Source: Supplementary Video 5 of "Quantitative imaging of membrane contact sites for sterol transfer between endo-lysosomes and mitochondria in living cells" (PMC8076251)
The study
The authors use quantitative live-cell imaging to examine the spatial relationship between late endosomes/lysosomes (endo-lysosomes) and mitochondria in human skin fibroblasts, including cells from patients with Niemann-Pick type C disease. They are interested in how sterol reaches mitochondria and in the endo-lysosomal sterol-binding protein NPC2.

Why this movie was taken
It is part of the time-lapse description of the two organelles. The cells are NPC2-deficient patient fibroblasts, given 100 nM NPC2 protein tagged with Alexa546 for 72 h (red, endo-lysosomes that contain the protein) and stained with MitoTracker Green for 30 min (green, mitochondria). Imaging was on a spinning disk confocal microscope at 37 °C and 5% CO2, one image per second for 3 min (180 frames). The movie is a single two-colour panel, apparently a small zoomed region of a larger field. No clock or scale bar is visible in the frames supplied.

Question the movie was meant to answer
How do the red endo-lysosomes and green mitochondria behave relative to one another over time, in position, movement and shape?

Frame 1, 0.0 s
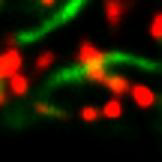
These skin fibroblasts lack their own NPC2, the soluble protein that normally picks up cholesterol inside late endosomes and lysosomes and hands it on, largely to membrane-bound NPC1, for export. Without it, sterol is trapped there. From other work, added NPC2 is endocytosed, probably through mannose-6-phosphate receptors, and restores export. After 72 h the Alexa546-NPC2 sits in discrete, mostly rounded organelles, as expected for protein delivered to endo-lysosomes. MitoTracker marks the mitochondria, here slender curved tubules. Both organelles normally travel on microtubules and can be tethered to each other, and such contacts are one possible route for sterol into mitochondria. The movie tests whether neighbouring organelles stay together, move together or change each other's shape.

At the start, most endo-lysosomes lie free of mitochondria, but an elongated, irregular one, or several packed together, straddles the central mitochondrion, where the two markers overlap. Mitochondrial signal emerges on both sides, so this may be one tubule passing over or under the endo-lysosome, or two ends meeting there. More endo-lysosomes trail away from the crossing, and the upper mitochondrion ends close to another cluster. Overlap at this resolution shows proximity, not a membrane contact, and a single frame cannot separate a lasting association from chance crossing.

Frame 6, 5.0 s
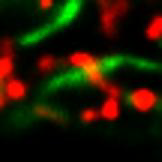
The endo-lysosome at the crossing changes shape without leaving the mitochondrion. Over 5 s the overlap stays almost in place while its upper end swings over to lie alongside the mitochondrial tubule. Its lower side draws out into a thin NPC2-containing strand reaching the endo-lysosome below. A pinned middle with mobile ends would fit a tether to the mitochondrion, with motors probably pulling membrane along microtubules, but crowding could also hold it there for so short a time. The strand may be a tubule, or a small separate endo-lysosome stretched between its neighbours; this resolution cannot show whether their lumens connect.

The mitochondrion remains on both sides of the crossing and bends only slightly. The rounded body beside the crossing resolves into endo-lysosome plus a small patch of mitochondrial signal, which ends up next to the large endo-lysosome. The two lower endo-lysosomes draw together and then part again, so not every close approach lasts.

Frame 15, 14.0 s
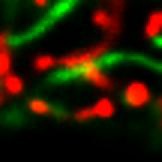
The endo-lysosome at the crossing keeps its hold on the mitochondrion while its free ends are remodelled, which strengthens the case for a pinned middle, though crowding or a shared track remains possible. By 8 s its lower strand has let go of the endo-lysosome below, and it then shortens to a stub, so that link was transient. The upper part spreads along the mitochondrion and by 9 s meets the endo-lysosome on its left, forming a narrow NPC2-containing band that is still unbroken at 14 s. By 13–14 s another thin extension points toward the upper cluster. Motors probably draw out these tubules, but a small bulge that looks separate at 10 s means several packed endo-lysosomes could also be involved.

The mitochondrial patch stays against the large round endo-lysosome as both shift slightly, suggesting shared movement. The upper mitochondrion thickens and kinks, then straightens by 14 s, its tip reaching the neighbouring endo-lysosome cluster. The lower endo-lysosome pair, previously parted, is joined again at this resolution.

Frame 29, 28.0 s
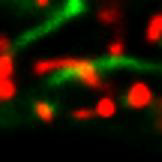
The endo-lysosome at the crossing reaches out and draws back while its middle stays on the mitochondrion. Its upper strand runs to the upper cluster at 15–16 s and 18 s, is pulled in at 20 s, re-extends at 21 s and has parted by 24 s. What is left is a compact round organelle touching the mitochondrion farther along, which smears upward again at 26–27 s before rounding up at 28 s. This could be a tubule pinching off, or a separate endo-lysosome that had been stretched between its neighbours. On the other side, the band to the left-hand endo-lysosome never breaks and thickens at 19–22 s and 27–28 s, though fusion and close packing look alike here. Nearly half a minute of overlap makes a chance crossing less likely, but does not prove a tether.

The lower-left endo-lysosome glides along a mitochondrion. Compact at 15–16 s, it stretches along a faint mitochondrial strand at 17 s and briefly links up with the lower pair, a run probably powered by motors on a track beside the mitochondrion. It draws back by 19 s, stretches thinly again at 22–23 s, and from 24 s rounds up with mitochondrial signal still beside it. The large round endo-lysosome also keeps its mitochondrial patch, whereas the upper mitochondrion's tip now ends just short of its cluster.

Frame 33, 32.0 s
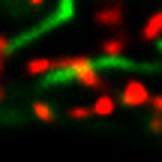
The left-hand arm of the endo-lysosome at the crossing is being redistributed while its middle holds on to the mitochondrion. Its NPC2 signal gathers into a compact body at the far end from 29 s, leaving a thinner, dimmer bridge that is still unbroken at 32 s. This resembles a tubule thinning between two swellings, perhaps before it separates, but two endo-lysosomes pulling apart would look similar. A faint strand again spans the gap to the endo-lysosome below, so that earlier link may have dimmed or re-formed.

The small round endo-lysosome stays just above the mitochondrion, whose bend peaks directly beneath it, particularly at 30–31 s. Coupling between them could produce this, though one shared track could too. The upper mitochondrion's tip again overlaps a neighbouring endo-lysosome.

Most organelles shift together by a small amount, which proves little about tethering because cell or stage drift would do the same. The large endo-lysosomes at the left edge leave much faster, consistent with their own transport or movement out of focus.

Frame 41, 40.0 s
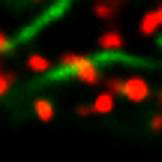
The endo-lysosome at the crossing loses its left-hand arm but keeps its hold on the mitochondrion. The thin NPC2-containing bridge still reaches the outer body at 37 s, but by 39 s it has parted, leaving a short stub on the crossing and a compact, separate endo-lysosome. This fits fission of a thinned tubule, though two closely packed endo-lysosomes pulling apart remains possible. In either case the middle stays put while its partners come and go, as a tether would predict.

The small endo-lysosome above the mitochondrion behaves differently. It backs off from 33 s, nearly fades out at 37 s, probably by leaving the focal plane, and returns bright by 40 s. The mitochondrion stays bowed while it is away, which weakens my earlier suggestion that their coupling produced the bend.

The large round endo-lysosome keeps its mitochondrial patch, which shifts around its edge from below to the side. At 40 s a faint NPC2-containing extension appears just beyond the patch; it could be a new tubule or a small endo-lysosome arriving.

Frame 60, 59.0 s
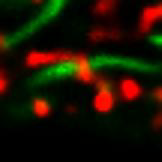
The endo-lysosome at the crossing regains its left-hand arm while its middle stays on the mitochondrion, now for nearly a minute. The outer body closes in by 43 s, and from 44–45 s a continuous NPC2-containing band runs beside the mitochondrion to the crossing and persists. That weakens my reading of the parting at 39 s as a completed fission: a tubule may have thinned below detection, or two endo-lysosomes may have re-docked or fused. In HeLa cells, docked lysosomes more often untether than fuse (PMC9437119), so docking deserves weight.

The mitochondrial patch changes partner. It lies between the large round endo-lysosome and its lower neighbour at 46–53 s, then sits on the lower one from 56 s as the large one draws away. Their earlier shared movement therefore did not reflect a lasting bond. By 59 s a strand again links the lower endo-lysosome to the crossing, passing this patch.

The small endo-lysosome above the mitochondrion fades by 46 s and reappears dimmer from about 48 s, probably by leaving and re-entering focus, while the bend beneath flattens. Coupling is possible again, but the earlier mismatch still argues against a simple pull.

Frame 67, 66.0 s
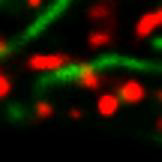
The endo-lysosome at the crossing all but sheds its left-hand arm within one second, yet one end stays on the mitochondrion. The NPC2-containing band is strong at 59 s and a faint trace at 60 s, and its outer part then shortens into a compact rod while the trace lingers. A tubule thinned almost to nothing would leave such a trace, as would two docked organelles easing apart, so a completed fission is not shown.

The remaining body shifts mostly to the lower side of the mitochondrion, overlapping it only at its upper end by 64–66 s. So the "pinned middle" is better described as a persistent contact zone. As it shifts, the gap in mitochondrial signal narrows, favouring one tubule running past the endo-lysosome.

The mitochondrial patch changes partner again. It caps the lower endo-lysosome, on the strand toward the crossing, until 62 s; by 64 s it lies between the two round endo-lysosomes, and by 66 s against the large one. The lower endo-lysosome rounds up as the strand fades, probably because a pull on its membrane was released. These associations are therefore exchangeable within seconds, unlike the one at the crossing.

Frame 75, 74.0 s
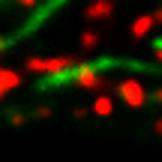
The endo-lysosome at the crossing keeps its upper end on the mitochondrion while its body shortens and rounds up by 74 s, as would happen if the pull on its free end eased. Mitochondrial signal now runs almost unbroken past it, further supporting one continuous tubule.

The small endo-lysosome above makes only a brief approach. It moves down by 69 s, stretches into a faint streak that reaches the crossing region at 70–72 s, then is compact again above the mitochondrion by 73–74 s. This could be a probing tubule or motor-driven stretching; no lasting attachment follows. The left-hand rod lengthens and becomes two-lobed, its tapered end reaching back along the mitochondrion toward the crossing.

The two round endo-lysosomes part from 70 s, and the large one becomes oval. The mitochondrial patch stays with it, on the side facing the crossing, so this partnership survives the separation for now. The elongated endo-lysosome at the upper right gathers into a compact body between 70 and 72 s, leaving only a thin, dim link to membrane at the edge of view, so such remodelling also occurs away from visible mitochondrial overlap.

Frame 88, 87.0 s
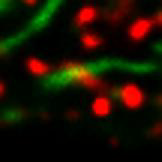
The endo-lysosome at the crossing stretches out again without leaving the mitochondrion, so its rounding at 74 s was a pause. From 78 s its NPC2 signal spreads back across the tubule, and by 87 s it lies obliquely over it, with a faint tail toward the lower round endo-lysosome. The contact zone has widened to both sides. Meanwhile the left-hand rod shortens from its near end into a compact body, while a dim NPC2-containing bridge persists toward the crossing until about 85 s. Membrane or content may be passing along it, but separate endo-lysosomes sliding together would look similar.

The mitochondrial patch stays beside the large endo-lysosome as that rounds up, but by 87 s it projects toward the crossing's tail. At the lower left, NPC2 signal fades by 83 s while mitochondrial signal remains, so that pair has separated or the endo-lysosome has left focus.

Away from mitochondria, the small upper endo-lysosome joins its neighbour in an arc at 80–83 s, then two compact bodies resolve, so reshaping does not require mitochondrial contact.

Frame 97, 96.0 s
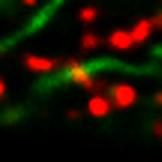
The endo-lysosome at the crossing draws its membrane back onto the mitochondrion. Its tail still reaches toward the two round endo-lysosomes at 92–93 s, shortens at 94 s, reappears at 95 s, and by 96 s most of its NPC2 signal is compact over the tubule. Repeated extension and retraction around one site fits a tether resisting motor pulls, although a shared track could hold it too. The left-hand rod lengthens back toward the crossing, with a faint bridge remaining, so its shortening by 87 s was reversible.

The large round endo-lysosome moves toward its lower neighbour and keeps the faint mitochondrial patch on its crossing-facing side.

Above the mitochondrion, another endo-lysosome comes into view at 88–89 s and travels toward it, linking the small upper endo-lysosomes and the upper-right one into a continuous chain by 91 s. It then rounds up beside the upper-right one, still short of the mitochondrion. Its steady descent over several frames favours motor-driven transport, although part of its appearance could be a change of focus; docking and fusion remain indistinguishable. The mitochondrion arches more without a visible endo-lysosome at its peak, so other forces can probably bend it.

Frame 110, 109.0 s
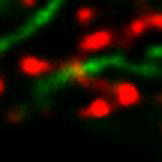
The endo-lysosome at the crossing spreads into thin strands again, so its compaction at 96 s was another pause. Its NPC2 signal dims over the mitochondrion by 98 s and extends toward the large round endo-lysosome. By 100 s a strand from the small endo-lysosomes above also reaches the crossing. Several strands meeting at one mitochondrial site could mean a tethered hub, but intersecting microtubule tracks would hold it there equally well.

The upper-right endo-lysosome moves toward this strand, touches it at 102 s, and by 105 s forms one elongated body where the dim endo-lysosome had been. Its link to the chain behind thins to a faint trace. Fusion, or one organelle sliding over another, would look alike.

The mitochondrion arches beneath but apart from this body, with a knob and a dim stretch beyond it at 107–109 s. This may be thinning or loss of focus; signal continues on both sides, so fission is unproven. At the lower left, NPC2 signal returns beside the mitochondrial patch, favouring a focus change over lasting separation.

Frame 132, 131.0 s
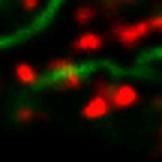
The endo-lysosome at the crossing is first drawn on from several sides and then let go, yet stays on the mitochondrion, now for over two minutes. The endo-lysosome above sends an arm down to it at 112 s and again at 117 s, and the left-hand rod stretches along the mitochondrion until a dim but continuous band joins them at 117–119 s. These links fail one by one. The strand toward the large round endo-lysosome dims by 124 s, and by 131 s its near part has gathered into a small bright spot below the tubule, leaving faint NPC2 signal beside the round pair. By then the rod has rounded up, parted from the crossing and shifted to the mitochondrion's faint far end. NPC2 signal remains on both sides of the tubule, as expected if strands retract onto an anchored site, although a shared track could still hold it.

The mitochondrion's dim stretch is continuous again by 111–113 s, so the possible thinning at 109 s was not fission. It also appears to join the right-hand mitochondrion, forming a fork; this could be fusion, or two tubules overlapping as they come into focus. Its arch persists while the endo-lysosome above it rounds up, again suggesting the bend does not depend on that neighbour's shape.

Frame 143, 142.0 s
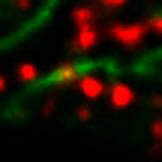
The lower of the two round endo-lysosomes makes a sudden run to the mitochondrion. It drifts away until 140 s, then within 2 s lies just below the tubule beside the crossing. So abrupt a switch suggests motor-driven transport, perhaps after release from a hold. A small, dim NPC2-containing body remains near its starting point. This could be membrane pinched from the tail seen at 133–138 s, or a small endo-lysosome it had been covering. The large round endo-lysosome does not follow, so the pair are not firmly joined.

The endo-lysosome at the crossing draws its lower spot back in and is a compact overlap by 142 s, while its upper strand fades. It kept its place through its neighbour's arrival.

The mitochondrion dims beyond the crossing at 138–140 s, then recovers, again arguing against fission. Its link to the right-hand mitochondrion is weak by 142 s, so the earlier apparent fork was more likely overlap than stable fusion. At the lower left, NPC2 signal now lies to the side of the mitochondrial patch, showing that pair can separate.

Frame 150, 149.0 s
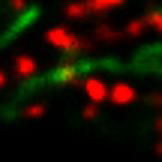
The lower round endo-lysosome pays the mitochondrion only a brief visit. It closes in through 144 s, overlaps the tubule's edge at 146 s, backs off by 147 s, and by 149 s is beside its large partner, its lower end meeting the small dim body. This fits touch-and-go transport, and such visits could allow exchange, but no transfer is visible.

As the visitor touches, NPC2 signal at the original crossing falls to about a third of its level at 142 s. By 147 s a compact overlap is back at the same site, but only partly recovered, with a faint strand toward the departing visitor. Free endo-lysosomes stay bright, so bleaching does not explain the loss; membrane may have left the contact, or it may have shifted out of focus. The endo-lysosome above separates from its upper neighbour and turns, and faint NPC2 and mitochondrial signals both bridge from it to the crossing, perhaps including a thin mitochondrial side branch.

The mitochondrion's gap at 147 s closes within a second, so it is not fission. The upper mitochondrion now shows a blunt, brighter tip, having retracted or lost its far part from focus. The triangular endo-lysosome fades to a strand and a small body, with no mitochondrion overlapping it.

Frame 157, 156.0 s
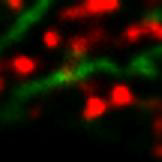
The endo-lysosome at the crossing stays on the mitochondrion as a dim overlap, with faint NPC2-containing strands toward endo-lysosomes above and below it by 154–156 s. That the overlap persists while its partners rearrange fits a tethered site, though intersecting tracks remain possible.

The returning visitor moves farther from the mitochondrion. By 150 s it and the small dim body form one tapered endo-lysosome, which becomes oval and then pointed as the strand to the crossing reappears. Fusion or covering would look alike, and the pointed shape suggests pulling.

The endo-lysosome above briefly joins its upper neighbour through an arm at 151–152 s, then rounds up by 154 s. A dimmer body stays behind over the possible mitochondrial side branch and bridges back to it at 155 s. It may have been pulled off, or been a separate endo-lysosome all along.

The upper mitochondrion extends past its blunt end again from 150 s, too fast for likely regrowth, so focus loss is the better explanation for its apparent retraction. The lower-left endo-lysosome fades, probably for the same reason.

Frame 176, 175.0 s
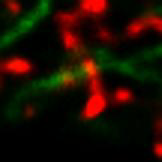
A second endo-lysosome contact forms on the mitochondrion, a short way along from the first. By 158 s the small bright endo-lysosome above has moved onto the dimmer body; fusion or stacking would look alike. The combined body turns toward the tubule by 166 s, then glides quickly down onto it: by 168 s it has drawn out into two lobes with the lower one meeting the mitochondrion, and by 170 s that lobe lies across it. The path runs crosswise to the main tubule and beside the faint mitochondrial side branch. Meanwhile, the tapered endo-lysosome below extends a strand upward from 161 s, which meets the lobe at 169 s. By 175 s this strand is thick and continuous while the link above thins. Approach from both sides suggests motors drawing membrane along a shared track, perhaps ending in docking, though luminal continuity is unproven.

The original overlap stays dim but in place, so the new contact does not displace it. Mitochondrial signal is weak at the new crossing, but a gap there at 162 s preceded contact and partly filled by 166 s, so constriction or fission cannot be inferred. The mitochondrial fork reappears, so crossing tubules and a real junction both remain possible. The large round endo-lysosome shrinks by 175 s, probably by leaving focus.

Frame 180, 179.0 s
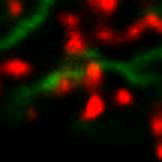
The new contact outlasts the links that formed it, and its endo-lysosome divides in two. The connection to the endo-lysosome above is lost by 177 s, while the strand from below fills into a thick dumbbell of NPC2 signal that stays one body through 178 s. Within the next second the neck collapses to a faint trace, leaving one endo-lysosome on the mitochondrion and the tapered one below. This could be fission of a single organelle lying across the mitochondrion, as its bright, continuous neck suggests. Two docked organelles parting would look similar, earlier links re-formed after thinning, and the movie ends before this one can be seen to last.

At the original site NPC2 signal slips to the mitochondrion's lower edge by 179 s, still touching at this resolution. Some NPC2-positive body has therefore met this stretch of mitochondrion for the whole three minutes, although much dimmer after 143 s, so it need not be the same intact organelle throughout. Mitochondrial signal weakens at the new crossing but continues on both sides, so no fission of the mitochondrion is shown. Away from mitochondria, a faint strand joins two upper-right endo-lysosomes.

Overall, some contacts persist while partners exchange within seconds. That could give sterol repeated chances to transfer, though neither tethers nor sterol are visible here.

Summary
In these NPC2-deficient fibroblasts, internalised Alexa546-NPC2 marks endo-lysosomes that are mostly mobile, while MitoTracker shows longer mitochondria that bend and drift more slowly. In other work, NPC2 helps export trapped cholesterol, and a minor part of it reaches mitochondria in an NPC2-dependent way (PMC10644255).

An NPC2-positive endo-lysosome, or a tight group, overlaps the central mitochondrion from 0 s and still touches its lower edge at 179 s, though much dimmer after 143 s. Around this site, NPC2-containing strands glide along and across the mitochondrion, thin, part and rejoin: the left-hand arm joins by 9 s, thins at 32 s, parts at 39 s, returns by 45 s, shrinks to a trace at 60 s, rejoins dimly at 117–119 s and is gone by 131 s. Motors probably pull these membranes along microtubules.

Other encounters are brief. A lower-left endo-lysosome stretches along a faint mitochondrion at 17 s and draws back. A round one runs to the mitochondrion at 140–142 s and leaves by 147 s. At 167–170 s an endo-lysosome glides down onto the mitochondrion, joins a strand from below, loses its link above by 177 s, and at 178–179 s the resulting dumbbell splits into two bodies. Gaps in mitochondrial signal refill or leave signal on both sides, so mitochondrial fission is not shown.

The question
The movie answers this partly. Endo-lysosomes either keep an overlap at one mitochondrial site for minutes, glide along or across the mitochondrion, or visit for seconds; many never overlap it. The lasting overlap (0, 32, 87, 142 and 179 s) changes shape, slides slightly and fades, but is present throughout. The visit at 140–147 s and the new overlap with its final split at 168–179 s show the dynamic side. Shared displacement is mostly explained by general drift, and mitochondrial bends do not consistently follow endo-lysosome movement (33–40 s). Two-dimensional overlap cannot separate a tether from a shared track or stacking. One small region cannot give contact frequencies, and sterol was not imaged.

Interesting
1. NPC2-containing endo-lysosomes repeatedly join and part, also away from mitochondria (80–83, 88–92 s), and one dumbbell divides at 178–179 s. This could be tubulation and fission, kiss-and-run exchange that spreads NPC2, or docking without fusion; in HeLa cells most lysosome–lysosome tethers end in untethering, not fusion (PMC9437119). The reshaping is clear; lumen continuity is uncertain. Photoactivating luminal cargo in one organelle, with a LAMP1 membrane marker, would test it.

2. The persistent overlap acts like a hub: strands converge there at 100, 112 and 117 s while partners change. Another recording from the study also shows an endo-lysosome staying by one mitochondrion while others meet it. It could be a tethered site or a microtubule intersection. I am moderately confident that the overlap persists, less that it is one organelle throughout, and not of the cause. Imaging microtubules, then using nocodazole or depleting candidate tethers, would separate these.

3. A small mitochondrial patch switches between endo-lysosomes (46–66 s). It could be a fragment, a mitochondria-derived vesicle or the tip of an out-of-focus tubule. Bleed-through is unlikely, since equally bright endo-lysosomes away from mitochondria show almost no MitoTracker signal. Confidence in its identity is low. Fast volumetric imaging with matrix and outer-membrane markers would help.

